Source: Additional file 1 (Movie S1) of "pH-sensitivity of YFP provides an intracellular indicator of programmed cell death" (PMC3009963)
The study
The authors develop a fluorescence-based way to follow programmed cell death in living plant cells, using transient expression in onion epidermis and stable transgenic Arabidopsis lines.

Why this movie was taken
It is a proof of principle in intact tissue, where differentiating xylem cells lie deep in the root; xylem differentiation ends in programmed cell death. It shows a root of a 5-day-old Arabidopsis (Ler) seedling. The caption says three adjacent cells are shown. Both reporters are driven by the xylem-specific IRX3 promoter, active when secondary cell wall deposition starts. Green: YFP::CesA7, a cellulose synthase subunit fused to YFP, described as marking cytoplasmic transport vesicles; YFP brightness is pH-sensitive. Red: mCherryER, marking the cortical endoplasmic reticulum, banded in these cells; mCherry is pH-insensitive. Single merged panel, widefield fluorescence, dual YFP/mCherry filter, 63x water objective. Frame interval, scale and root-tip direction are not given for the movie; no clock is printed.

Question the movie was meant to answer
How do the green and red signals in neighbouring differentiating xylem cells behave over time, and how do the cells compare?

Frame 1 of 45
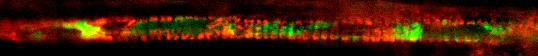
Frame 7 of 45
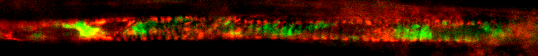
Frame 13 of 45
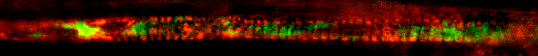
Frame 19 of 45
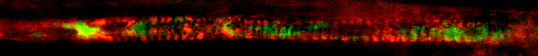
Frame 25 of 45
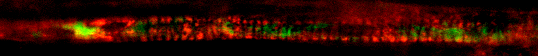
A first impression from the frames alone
Fractional YFP loss accelerates, which simple first-order bleaching does not predict. The notes put YFP loss per six-frame interval at about a fifth early on, a third in frames 19-25, then roughly two-thirds or more in frames 25-31 and 31-37. The sheets agree: a slow dimming is followed by near disappearance. Under constant illumination and frame spacing, first-order bleaching removes a constant fraction, so acceleration favours an added process such as progressive acidification or CesA7 loss. mCherry does not accelerate to the same extent. The main reservation is that a subtracted background or a black-level cutoff would make a plain exponential appear to accelerate.

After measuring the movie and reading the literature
Dying xylem cells lose yellow glow ever faster
In two of the three root xylem cells in one movie, the yellow tag on a cellulose-making enzyme fades slowly and then collapses, faster than steady bleaching or a display cut-off allows, while red and the third cell speed up much less; the cause was not tested.

Nobody measured pH, tried recovery, or varied the light in these root cells, so the cause of the fading is untested. What can be tested is its shape, in three cells of one movie.

Xylem cells die as they mature, and the source paper reads fading YFP as a sign of an acid cytosol. The first reader saw the fading speed up. The numbers are right, but the argument was not sufficient: a simulated exponential with a subtracted black level also loses a growing fraction. A sigmoid fit is no better as proof, since simulated exponentials usually favour it too.

Tests that an offset cannot fool still support acceleration in two of the three cells, from frame 13. Absolute loss rises before it falls in 21 of 33 blocks, and in none of the simulated blocks; 12 of 33 miss the threshold. The offset-free rate in the right-hand cell climbs from 0.013 per frame at frame 13 to 0.130 at frame 25. Bright and dim pixels halve almost together, whereas constant bleaching through a fixed display curve makes bright ones lag. This is clear in the right cell and the near part of cell 1, weaker in its far part.

The third cell fades more slowly. At matched brightness, frames 29 to 32, its patch loses 15% while the others lose 47-51%. It was saturated earlier and changes shape at frames 24-28, so it is a limited control.

Some results go the other way. Red also accelerates, from 1-5% to 5-9% per three frames in the fading cells, and 25 of 35 red blocks there pass the same shape test. The patch rate roughly doubles. A weak field-wide change, or YFP leaking into red, may therefore be present. It cannot by itself explain a threefold difference between cells.

A pH fall is the leading explanation for the strong part. YFP dims in acid and mCherry does not, and onion cells regained YFP at pH 7. Light damage that acidifies cells, and loss of the protein, remain open; the near-synchrony of two cells keeps the former alive.

The paper reports the disappearance over six minutes and shows five stills without a curve. Its other figures are onion cells. Root-cap acidification during death is published, and a 2024 review calls acidification in tracheary elements assumed rather than measured. What remains new is modest: simple bleaching is an inadequate account of two cells in one display-scaled movie.

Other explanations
1. Single-exponential bleaching with clipped background. For: mimics fractional acceleration and even sigmoid fits. Against: 21/33 blocks rise in absolute loss against 0 simulated, tests b and c. About 0.04.
2. Field-wide change of lamp, exposure, gain or interval. For: red (25/35 blocks) and the patch also speed up; settings unknown. Against: size differs about threefold between cells at matched brightness. As sole cause 0.06; as a minor contributor about 0.4. YFP bleed-through into red could also give the red part.
3. Cumulative light damage, possibly through acidification. For: near-synchrony of two cells. Against: the patch cell under the same light fades slowly. Contribution about 0.3.
4. Proteolysis or loss of YFP::CesA7. For: dying cells. Against: patterns dim in place. Not excluded, about 0.15.
5. Motion or focus. Against: the two fading cells are stable at frames 24-31; only the patch cell rearranges then, changes reaching the wall zone. About 0.03.

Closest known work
Nearest: PMC3009963 (opened): the same movie and cells; YFP loss with mCherry kept, attributed to pH. Left as new: the time course accelerates and simple bleaching does not fit.
PMC7615778 (opened in part): root-cap death with a ratiometric pH sensor; acidification at the onset of death execution, more gradual in smb-3. Same: developmental death in Arabidopsis root. Differs: tissue, sensor.
PMC11530775 (opened in part): review saying acidification in tracheary elements is assumed, not measured.
PMC5665488 (opened in part): protoxylem vacuolar rupture; no pH time course in passages found.
PMC9796540, PMC6271172, PMC5607329: search entries only, not opened.

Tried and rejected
Fractional loss alone and sigmoid-against-exponential fits: rejected, clipped simulated exponentials pass both. Tissue autofluorescence as green control: too dim and clipped. Patch before frame 29: partly saturated and then moving, so only unsaturated, brightness-matched pixels count. Red as a clean non-accelerating control: rejected, it accelerates weakly. Rates after about frame 34 in fading cells: few pixels. Static-curve test in the patch at frames 14-23: no discrimination (0.76 against 0.73).

